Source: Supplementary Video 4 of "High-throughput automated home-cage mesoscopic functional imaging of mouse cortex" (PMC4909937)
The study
The authors build a home cage in which water-restricted mice enter a tube and trigger their own head-fixation for water rewards, while a Raspberry Pi camera images the cortex through intact skull.

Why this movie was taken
It shows one head-fixation trial in an awake female transgenic mouse expressing the calcium sensor GCaMP6s (Ai94 crossed to Emx1-cre and CaMK2-tTA). It is a processed wide-field recording: green fluorescence filtered at 0.3-3 Hz, signal common to the whole window removed, no within-trial movement correction. Colour gives fractional fluorescence change (ΔF/F0), from dark blue (-0.9%) to red (2.2%); higher values mean fluorescence, hence calcium, above baseline. The two coloured areas are the two sides of the cortex in the bilateral window; black is masked. The white plus is not explained for this movie (bregma is marked by a white dot in the figures). The caption gives no stimulus or reward times. Printed clock in seconds, 0 to about 26 s; camera rate 30 Hz. Scale bar 1 mm.

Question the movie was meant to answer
How does the calcium signal vary over space and time across the cortex during a single self-initiated head-fixation trial?

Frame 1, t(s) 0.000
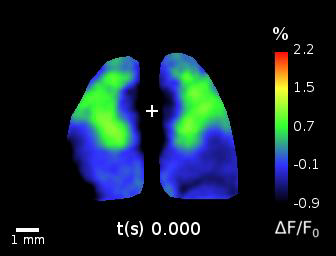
The tissue is the dorsal cortex of an awake mouse, with both hemispheres seen through intact skull. Emx1-cre and CaMK2-tTA direct GCaMP6s mainly to excitatory neurons. When these cells depolarize and spike, calcium enters and the sensor brightens, then fades over hundreds of milliseconds, so each point averages many cell bodies, dendrites and axons. Thalamic input, local recurrent circuits and callosal axons normally tie areas into networks that often act in matched pairs. The trial asks how these networks shift while a mouse that fixed its own head waits, moves or drinks.

At the clock's start, sensorimotor cortex is already engaged on both sides. Assuming the narrow end is frontal and the plus marks bregma, a band about 1% above baseline runs from frontal motor cortex back to probable forelimb and hindlimb somatosensory cortex. Medial frontal and posterior territories, probably including visual and retrosplenial cortex, sit below baseline. Because the shared signal was removed, those low values mean less calcium relative to the rest of the window, not necessarily inhibition. The near mirror symmetry suggests bilateral coupling, perhaps with limb movement or posture, but one frame cannot separate that from spontaneous activity, and blood absorption could contribute.

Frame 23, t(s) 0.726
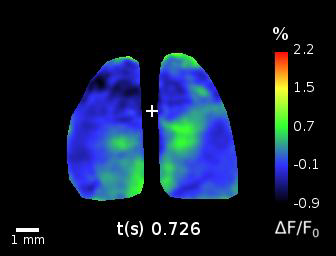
The sensorimotor networks lose their bilateral match and then disengage, as activity shifts toward posterior midline cortex. The band first dims on both sides, and probable retrosplenial cortex brightens briefly around 0.13-0.26 s. The band partly recovers by 0.4 s, then the hemispheres diverge: one side (the right, if seen from above) climbs from frontal motor to somatosensory cortex, reaching just over 1% near 0.59 s, while its partner fades. Callosal coupling therefore does not keep the two sides locked. A one-sided limb movement or postural shift could drive this, but behaviour is not shown.

By 0.73 s most of the frontal band has collapsed, leaving smaller paired foci in probable hindlimb or parietal cortex, while retrosplenial territory rises again on both sides. That last drop took about 0.13 s, faster than GCaMP6s usually decays, and fine streaks appear frontally, so uncorrected head movement, along with filtering and common-signal removal, may exaggerate a real network switch.

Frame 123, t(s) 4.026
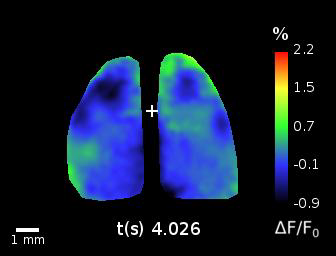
Activity now alternates between anterolateral and posterior cortical networks, and the two hemispheres favour different ones. The retrosplenial rise fades by 1.3 s as lateral frontal motor cortex recruits on both sides. By 1.8 s the right side keeps a frontal-to-forelimb band, while the left is most active in posterolateral cortex, perhaps barrel or visual areas. Posterior cortex then rises on both sides near 2.9 s, led by the left, before the right anterolateral edge peaks near 1.5% at 3.4 s.

In other mouse studies anterolateral motor cortex takes part in licking and orofacial movement, so licking or whisking is a plausible but untested driver; spontaneous activity is another. Medial frontal cortex, low for most of this period, ends above baseline, mainly on the right, while a more lateral frontal patch drops on both sides, suggesting neighbouring motor territories engage separately. Common-signal removal holds the window's mean at zero in every frame, so a rise in one territory must be offset elsewhere, which exaggerates this alternation; movement or midline blood flow could sharpen the edge signals.

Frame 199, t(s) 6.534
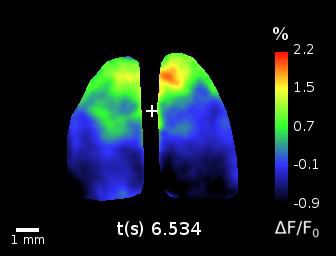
Medial frontal cortex, probably secondary motor cortex, becomes the dominant network on both sides. The right side leads from 4.0 s, the left joins clearly by about 5.3-5.7 s, and the last half second brings the steepest rise, to almost 2% on the right and about 1.4% on the left. This staggered build-up fits recurrent and callosal excitation recruiting matched territories, though shared thalamic or arousal input could do the same. In other mouse studies, secondary motor cortex is active around movement preparation and licking. The study's average of 18 rewarded head-fixations shows no sustained medial frontal rise over the same seconds, so this is more likely specific to this trial than a regular anticipation of water; behaviour is not shown.

The left posterolateral focus peaks near 4.9 s and is gone by 6.1 s. By 6.5 s left activity spreads through the formerly low lateral frontal patch into probable limb somatosensory cortex, while its right counterpart stays near or below baseline. Retrosplenial cortex drops to about −0.7 to −0.9% around 5.0-5.4 s as the medial frontal rise gets under way, then partly recovers on the left but stays low on the right, the side of stronger frontal activity. Much of this posterior low may therefore be the counterweight that common-signal removal imposes, and midline blood flow could contribute.

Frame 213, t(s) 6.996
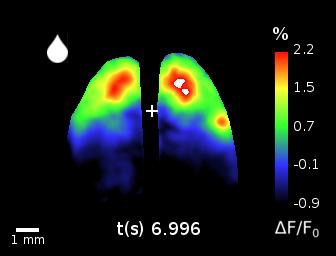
A drop symbol appears at 6.73 s, probably marking water delivery, and about 0.13 s later the cortex switches into a strong frontal and lateral response, as expected if the mouse starts to lick. Medial frontal activity wavers between about 1.4 and 1.8% as the symbol appears. Between 6.86 and 6.93 s the right frontal peak then jumps about 0.5 mm laterally and a left peak forms to match, each about 1.5 mm from the midline; they reach about 2.1% on the left and beyond 2.2% on the right. This is near the border of secondary and primary motor cortex; in other mice, stimulating a site 1.4 mm lateral and 1.9 mm anterior to bregma moves the whiskers, while the jaw site lies about 1 mm further out (PMC6859494). The reward thus recruits a neighbouring motor territory rather than simply extending the earlier build-up.

A compact focus about 3 mm from the midline and 0.5 mm behind the plus emerges on the right by 6.86 s and nears 1.9%. It lies between the tongue-jaw and C2-whisker sensory sites mapped in other mice (PMC6859494), so it is probably whisker or mouth somatosensory cortex receiving touch and movement feedback; the left lateral cortex responds more weakly and diffusely. Posterior cortex falls below −0.9% in places, partly through common-signal removal. Brief midline-edge brightening at 6.80-6.86 s suggests vessels or head movement, which could add to the change, but the sustained, matched frontal foci favour neural recruitment.

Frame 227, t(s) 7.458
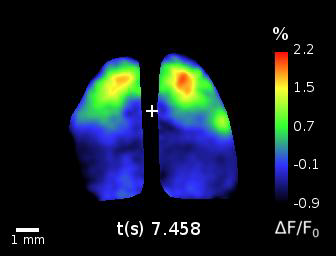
The frontal and lateral response crests and starts to subside, with right frontal motor cortex holding on longest. Both frontal foci peak near 7.06 s, each passing 2.2%, along with the right whisker or mouth focus at about 2%. The left frontal focus and the lateral focus then fall to roughly 1.7% and 1.1%. The right frontal core shrinks but stays above 2.2% until 7.39 s, then drops to about 2%. This gradual decline fits GCaMP6s clearing after an initial burst of firing, while the right side's persistence suggests continued local drive, perhaps from ongoing licking, though no licking is shown.

The drop symbol disappears between 7.06 and 7.13 s after about a third of a second, so the cortical response outlasts it; the symbol probably marks delivery rather than how long the mouse drinks. Because GCaMP6s fades over hundreds of milliseconds, firing may have eased earlier than the fluorescence. Posterior cortex reaches its lowest point at the frontal peak, then recovers to around −0.4%. With the window's mean held at zero, a frontal surge this large forces other cortex down, so the mirrored posterior dip cannot be read as inhibition.

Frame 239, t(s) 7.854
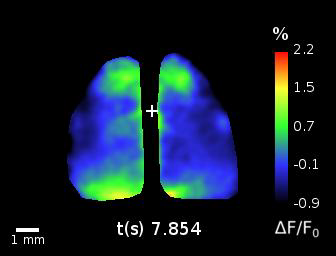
The reward-linked frontal and lateral response winds down while posterior cortex, probably retrosplenial and medial visual areas, becomes active. Frontal motor cortex falls to roughly 1.1% on both sides, and its right-sided advantage is largely gone by 7.72 s. The right whisker or mouth focus drops from about 1.1% to near baseline, so sensory and motor foci decline together, as expected if the initial burst of licking or facial movement is easing, though behaviour is not shown.

The posterior rise starts near 7.59 s, jumps on the left around 7.72 s and reaches about 1.4%, spreading forward and laterally; on the right it stays mostly near the posteromedial corner. Frontal cortex is still above baseline while lateral cortex goes low, so this is not just the frontal signal inverted. Common-signal removal still pushes posterior values up as the frontal signal fades. Bright midline margins come and go, suggesting vessels or head movement, so the extreme posterior edge values are less secure than the broader left-sided spread.

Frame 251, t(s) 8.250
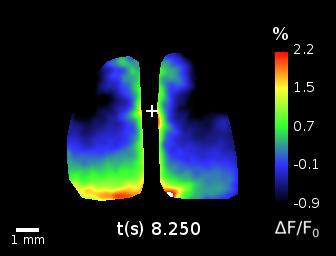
Posterior cortex takes over as the reward-linked frontal and lateral response ends. Probable visual and retrosplenial areas on the left climb steadily from about 1.4% to 2%, the rise reaching almost 2 mm forward. On the right, the posteromedial corner passes 2.2% while lateral visual territory rises only slightly, so recruitment stays lopsided. Medial frontal cortex fades to roughly 0.4% on both sides. A weak left parietal or hindlimb rise lasts until about 8.05 s, then dissolves. The study's average of 18 rewarded fixations also shows visual territory rising about 1-2 s after water, but on both sides, so a posterior phase seems usual and this lopsidedness particular to the trial.

Lateral motor and adjoining forelimb or mouth cortex sinks below −0.9% on both sides, the right first. Firing there may have eased, but common-signal removal would deepen the dip. About a second after the reward peak, increased local blood flow could also absorb fluorescence. The midline margins now stay bright, and the posterior signal is strongest at the window edge, so vessels or head displacement may contribute, making a purely neural shift uncertain.

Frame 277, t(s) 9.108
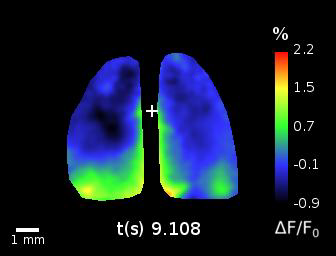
Posterior cortex reaches its peak and its activity shifts laterally, so the two hemispheres now share a matched pair of probable visual-area foci. On the left, the strongest activity sits near the posterior midline at 8.38 s, then moves to a posterolateral focus that passes 2.2% at 8.84 s. Its right counterpart emerges around 8.6-8.7 s, reaches about 0.8% and persists, separated by a low gap from the posteromedial, probably retrosplenial, corner. This pairing away from the midline strengthens the case for a neural component, perhaps through callosal or shared thalamic drive, though visual input and behaviour are not shown.

Frontal motor cortex slips below baseline, and the left low spreads back into probable limb somatosensory cortex. Lateral frontal cortex then recovers toward baseline, the right by 8.98 s and the left by 9.11 s, as left posterior activity falls to about 1-1.5%. That near-simultaneous convergence suggests common-signal removal had exaggerated the contrast. The midline margins stay raised throughout, consistent with a vessel or displacement contribution.

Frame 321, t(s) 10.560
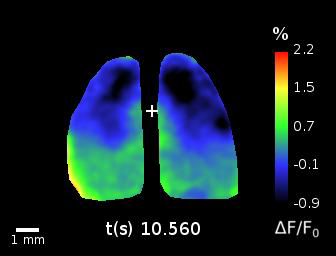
The sharp posterior foci dissolve into a broader, weaker state: parietal, visual and retrosplenial cortex stay modestly active while the frontal motor network drops. By 9.64 s the paired visual-area foci have largely faded and the left limb-cortex low has filled to slightly above baseline; that low then partly returns. Activity spreads from the midline behind the plus on both sides around 9.37 s, but its finger-like extensions follow dark surface vessels visible in the study's raw recording through the same window, so blood absorption or head movement probably contributes there.

Frontal motor cortex falls on both sides, more deeply on the right, partly recovers around 10.0-10.3 s, then falls again below −0.9%. By 10.56 s the right lateral site that joined the reward surge is also very low, suggesting that these motor and sensory areas rise and fall as a coupled network even without reward. The rebound between the two dips is hard to explain by slow blood-flow changes alone, though common-signal removal may deepen them. The left posterolateral margin strengthens from 9.8 s to about 1.5%, perhaps in lateral visual or auditory cortex, but its edge position makes this less secure.

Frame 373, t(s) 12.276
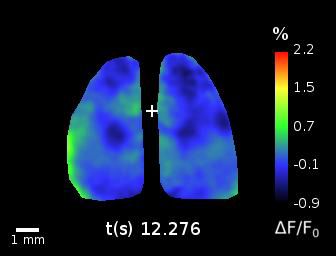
Frontal motor and posterior cortex trade activity once more, then both settle toward baseline. At 10.82 s the frontal motor low eases, mainly on the left, as activity gathers in parietal and neighbouring retrosplenial cortex on both sides. By 11.09 s frontal motor cortex is again below −0.9%, and probable visual cortex rises to about 0.7-1% on both sides, a swing lasting only about a quarter of a second. Shared thalamic or arousal input could drive this paired swing, but common-signal removal forces such opposition.

The contrast then decays, with only a weak posterior rise and right frontal dip near 12.0 s. By 12.28 s medial motor cortex beside the plus rises slightly, more on the left, while small matched lows mark probable hindlimb or trunk somatosensory cortex, suggesting finer bilateral coupling. The right lateral site stays low, near −0.5%, until about 12.2 s, in line with the lasting right frontal low; this slow parallel course supports their coupling without reward. The left posterolateral margin weakens but persists, possibly an edge effect.

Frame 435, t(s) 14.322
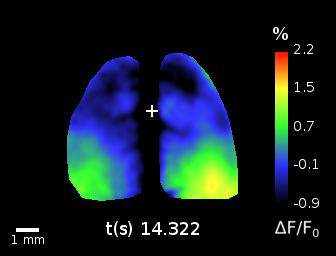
After a quiet second or so, probable visual cortex activates on both sides, the right first. Until 13.3 s only weak foci remain: matched medial motor patches beside the plus and lows in probable hindlimb or trunk cortex, which spread on the left. Lateral frontal patches rise faintly on both sides at 13.6 s, to about 0.3-0.4%. Right posterolateral cortex then climbs to about 1% by 13.99 s and 1.5% by 14.32 s; the left joins only in the last third of a second, reaching about 0.8%. This lag fits callosal recruitment or unequal thalamic drive, but no visual stimulus or behaviour is shown.

Unlike the post-reward episode, probable retrosplenial cortex stays low on the left and only slightly above baseline on the right, so visual areas can engage without it. Frontal motor cortex drops below −0.9%, mainly on the right, an opposition that common-signal removal exaggerates. The midline margins and branches behind the plus turn dark where finger-like extensions brightened earlier. These branches lie along surface vessels seen in the study's raw recording, so blood absorption or head displacement probably contributes there, making the medial low less secure than the broad visual rise.

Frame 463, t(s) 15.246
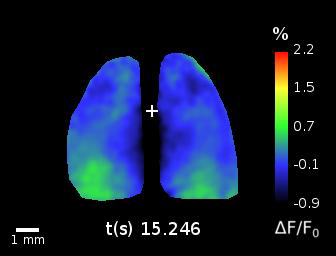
The paired visual-area response completes, then fades as frontal cortex recovers. The left side catches up by 14.52 s, when both probable visual areas reach about 1.5%, so the earlier right lead was a short lag rather than lasting one-sided recruitment. Both then decline over about 0.7 s to roughly 0.6-0.7%, a pace compatible with reduced firing and GCaMP6s clearing.

Frontal motor cortex is lowest at the visual peak and recovers as visual activity falls, timing that common-signal removal would favour. Matched lows in probable hindlimb or trunk cortex instead remain strong at 14.78 s, after the frontal low has eased, and only later dissolve, the right last. This separate timing suggests local bilateral circuits with their own dynamics, although the right low overlaps a surface vessel and is less secure than the left. By 15.25 s a weak left medial motor-to-limb band rises just above baseline, while retrosplenial territory stays low even as the visual response wanes; midline vessels or displacement may still contribute there.

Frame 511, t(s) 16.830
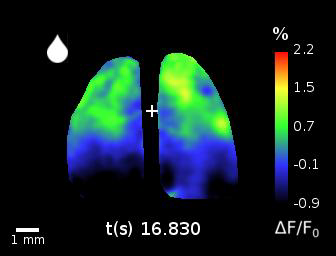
A second water reward probably arrives, and the frontal and lateral network seen after the first one re-engages. The drop symbol appears at 16.63 s, 9.9 s after the first. The study's 18-fixation average carries both symbols at the same clock times, so water seems to come on a fixed schedule rather than in response to a lick. About 0.2 s later, at 16.83 s, frontal motor cortex has climbed on both sides, to about 1.5% on the right, and the right whisker or mouth site, again about 3 mm from the midline, reaches about 1.3%. That site also tracked right frontal cortex in the reward-free stretches before, so the reward, probably through licking and facial touch, amplifies a standing coupling.

Limb somatosensory cortex acts first. A left patch appears by 16.04 s, and matched foci reach roughly 0.8% on both sides at 16.57 s, before the symbol, so a postural shift or anticipation is possible. The right visual area briefly strengthens alone, to about 0.8% at 16.30 s, then collapses. Posterior cortex falls below −0.9% across much of the left and parts of the right, again deepened by common-signal removal, with head movement possibly contributing.

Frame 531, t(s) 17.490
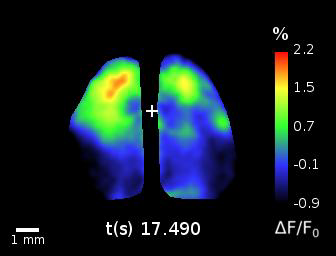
The second reward response crests and begins to subside, this time with the left hemisphere dominant. The right whisker or mouth focus peaks first, near 1.8% at 16.90 s, while secondary motor cortex keeps climbing. The left frontal focus passes 2.2% at 17.16 s, and the right reaches about 2.2% near 17.29 s. Early facial touch followed by sustained licking drive would fit this order, but neither is shown, and midline margins darken sharply at 16.90 s, suggesting head movement at the sensory peak.

By 17.49 s the frontal foci have fallen to about 1.8% on the left and 1.5% on the right. The drop symbol was gone by 17.03 s, so the response again outlasts it. The left response extends back into probable limb somatosensory cortex at about 1%, whereas its right counterpart stays weak; the greater right-sided persistence after the first reward was therefore not a fixed bias, and posture or tongue direction could differ. Posterior cortex again bottoms out near the frontal peak and partly recovers, as common-signal removal would favour.

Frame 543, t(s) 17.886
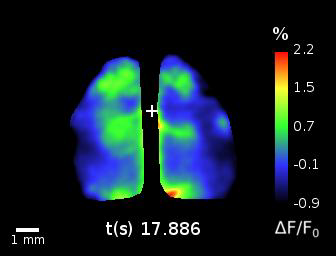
The frontal and lateral reward response winds down while limb somatosensory cortex outlasts it, splitting the left hemisphere's continuous band into two foci. Frontal motor cortex falls to about 0.9% on the left and 0.8% on the right, and the right whisker or mouth focus fades to roughly 0.4%. Probable left hindlimb or trunk cortex declines more slowly, to about 0.8%. A right limb patch climbs to nearly match it, but it joins the midline through a strip that follows a surface vessel, so part of that match is probably vascular. Hindlimb territory also rises on both sides as the frontal response fades in the study's 18-fixation average, so late limb activity seems a usual sequel to reward; postural adjustment after licking could drive it, but behaviour is not shown.

Posterior cortex begins to recover before the frontal signal reaches baseline, repeating the order seen after the first reward. This time the right posteromedial corner leads, reaching about 2.2%, while the left edge reaches only about 1%. That repetition fits a reward-linked network sequence, but common-signal removal and a delayed blood-flow response could also produce it. Both midline margins brighten, so vessels or head displacement make these edge signals less secure.

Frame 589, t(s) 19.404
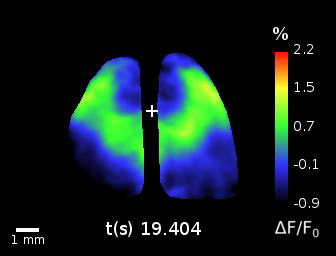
Sensorimotor cortex re-engages on both sides without a displayed reward, after the reward response has drained away. Secondary motor cortex fades to roughly 0.2-0.4% by 18.9 s and the left limb patch dissolves. Thin branches joining the bright midline remain, the right limb patch shrinking into one of them, and the right posteromedial corner passes 2.2%. Each branch brightens along the length of a dark surface vessel seen in the study's raw recording, without the paired bright and dark flanks that sideways displacement would give. Over a second after the frontal peak, this points to a change in blood absorption more than to movement.

Lateral frontal motor cortex then rises to about 0.8-1% on both sides by 19.14 s. Within another quarter second activity fills probable forelimb and hindlimb cortex, reaching about 1.2% on the right, while medial secondary motor cortex stays low. This matched arc resembles the opening network more than the reward response, so limb movement or posture is plausible, though behaviour is not shown. Posterior cortex falls, below −0.9% on the left, probably deepened by common-signal removal.

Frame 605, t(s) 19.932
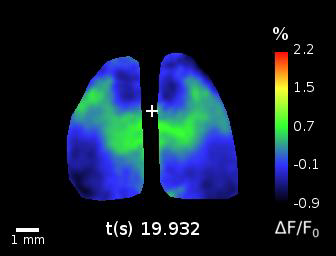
The bilateral sensorimotor episode winds down together on both sides, with probable hindlimb or trunk cortex holding up better than lateral frontal motor cortex. Over half a second, lateral frontal activity falls from about 1.2% to 0.5-0.6%, while the paired limb foci, near 1% at first, still reach about 0.7%. This matched, gradual decline fits reduced firing and GCaMP6s clearing after a brief shared drive, perhaps a limb or postural movement, though behaviour is not shown.

Medial secondary motor cortex sinks further on both sides, reaching its lowest near 19.67 s when the arc is already weakening, then partly recovers. That offset suggests the medial low is not simply the arc's inverse and that neighbouring motor territories have separate dynamics. The deep left posterior low instead eases as the arc fades, as common-signal removal would favour. The limb activity's late extension to the midline is less secure, since the margins there dim and rebrighten within about 0.3 s, suggesting displacement or vessels.

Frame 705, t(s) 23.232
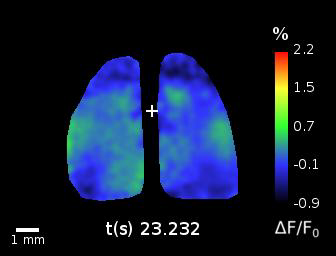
The paired limb episode gives way to a sequence centred on lateral somatosensory cortex, ending in a bilateral pattern that may be a whisker or facial network. The arc is gone by 20.46 s. The left lateral frontal-to-somatosensory band leads at 20.99 s, near 0.9%, then a right lateral focus reaches about 0.7% at 21.58 s as the left fades.

By 22.18 s probable hindlimb or trunk cortex drops on both sides while small matched patches, about 1.1-1.5 mm lateral and 0.5 mm ahead of the plus, rise. These reach roughly 0.7% at 22.70 s, together with lateral foci near 0.8%, then weaken by 23.23 s. In other mice sensory and motor whisker areas activate in sequence after whisker touch, but the motor site there is 1.5-1.9 mm anterior to bregma (PMC6859494), about 1 mm ahead of these patches. The lateral foci fit barrel cortex better, so whisking is plausible but the motor patches could equally be trunk or limb motor cortex; behaviour is not shown. No drop symbol appears, so this lateral activity does not require reward.

Posterior cortex dips below −0.9% on the left at 22.70 s, probably deepened by common-signal removal. Midline margins brighten at 20.46 and 22.70 s, probably from vessels or displacement.

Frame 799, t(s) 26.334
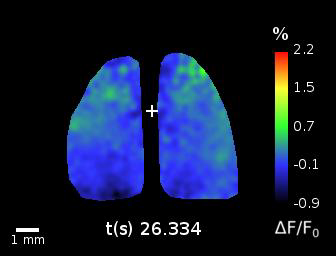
Lateral somatosensory and motor networks couple twice more on both sides, without a displayed reward, then fade as the recording ends. From about 23.9 to 24.2 s a broad sensorimotor state engages: the left lateral focus, probably barrel or mouth cortex, reaches about 0.8%, followed by right anterolateral and lateral cortex near 0.6%, with hindlimb territory slightly raised. Posterior cortex falls below −0.9% in places on both sides, largely as the counterweight that common-signal removal imposes, though the sharp, straight border of this low could also reflect head movement.

Hindlimb or trunk cortex then drops to about −0.5% on both sides by 24.4 s while the lateral foci persist, so limb and lateral territories separate. By 24.8 s a left frontal band joins and the right anterolateral edge strengthens, and frontal motor cortex peaks on both sides near 25.3 s at only about 0.7-0.8%, against more than 2% after water. Whisking or weaker facial movement could drive this shared sensory and motor activity, but behaviour is not shown.

By 25.8 s the networks are subsiding, and by 26.3 s only scattered frontal foci and a right anterolateral edge signal remain. The midline margins brighten near 23.8 s and again around 25.3-25.8 s, outlasting the frontal peak, so they more likely reflect vessels or displacement than retrosplenial firing.

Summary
Excitatory cortical neurons admit calcium when they fire, and GCaMP6s reports their summed activity. Thalamic, local and callosal inputs can recruit areas as bilateral networks. At 0 s, a matched sensorimotor band was active. It collapsed by 0.73 s, and anterolateral and posterior networks then alternated. Medial frontal cortex built up from 4.0 to 6.5 s before a drop symbol, probably marking water, appeared at 6.73 s. The frontal peak then moved laterally, to the border of secondary and primary motor cortex, and passed 2.2% near 7.06 s, with a right whisker or mouth focus. As these faded, posterior cortex rose, becoming a matched visual-area pair by 8.6-8.8 s. Activity was weak at 12.28 s, and visual areas rose again to about 1.5% by 14.5 s. A second drop at 16.63 s re-engaged the frontal and lateral network, now left-dominant. Without further drops, limb, whisker-like or facial, broad sensorimotor and frontal episodes followed near 19.4, 22.7, 24.0 and 25.3 s, fading by 26.3 s.

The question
The movie answers this partly. It clearly shows that the relative calcium signal is neither uniform nor fixed. It moves between bilateral networks within fractions of a second to seconds, and the hemispheres match at some times (0 s, 14.5 s, 19.4 s) and diverge at others (3.4 s, 17.49 s). The largest frontal responses start 0.1-0.2 s after the two drop symbols. The study's average of 18 rewarded fixations, with the symbols at the same clock times, shows the same frontal and lateral surge after both, so this part is reproducible; the slow medial frontal build-up before the first drop is not evident there. The movie cannot show causes, because behaviour is absent and the area names are inferred. Common-signal removal holds the window's mean at zero, so anterior and posterior cortex are pushed into opposition (correlation −0.9). Most of the signal varies more slowly than 0.2 Hz despite the stated 0.3 Hz filter, so filter rebound explains little, but slow blood-flow change is not excluded. Some midline signals follow surface vessels.

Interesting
The same right lateral focus, about 3 mm from the midline, joined both reward responses. It also tracked right frontal cortex in the reward-free stretches (correlation about 0.7), and the study's correlation maps likewise link frontal motor with lateral somatosensory cortex. It may be facial cortex sensing spout contact. I am confident it recurs, but only moderately of its identity. Tactile mapping, lick video and moving the spout would test this.

Hemispheric dominance reversed: the right frontal focus persisted at 7.46 s, whereas the left led at 17.49 s and extended into probable limb cortex. The 18-fixation average leans the opposite way, left after the first drop and right after the second, so neither bias belongs to reward order. Tongue direction or posture could differ, but that is a guess. Tracking tongue and limbs over many motion-corrected trials would test it.

Posterior signal rose as both frontal responses faded, broadly on the left at 8.25 s but mainly at the right corner by 17.89 s. The average shows a bilateral visual-area rise 1-2 s after both drops, so a post-reward posterior phase is repeatable. Whether it is neural is less certain, because the average too has its mean held at zero and blood flow was not corrected. My confidence in a neural origin is moderate for the lateral visual foci and low for the midline and corner signals. Data without common-signal removal, reflectance correction and calcium-insensitive GFP mice would separate these.

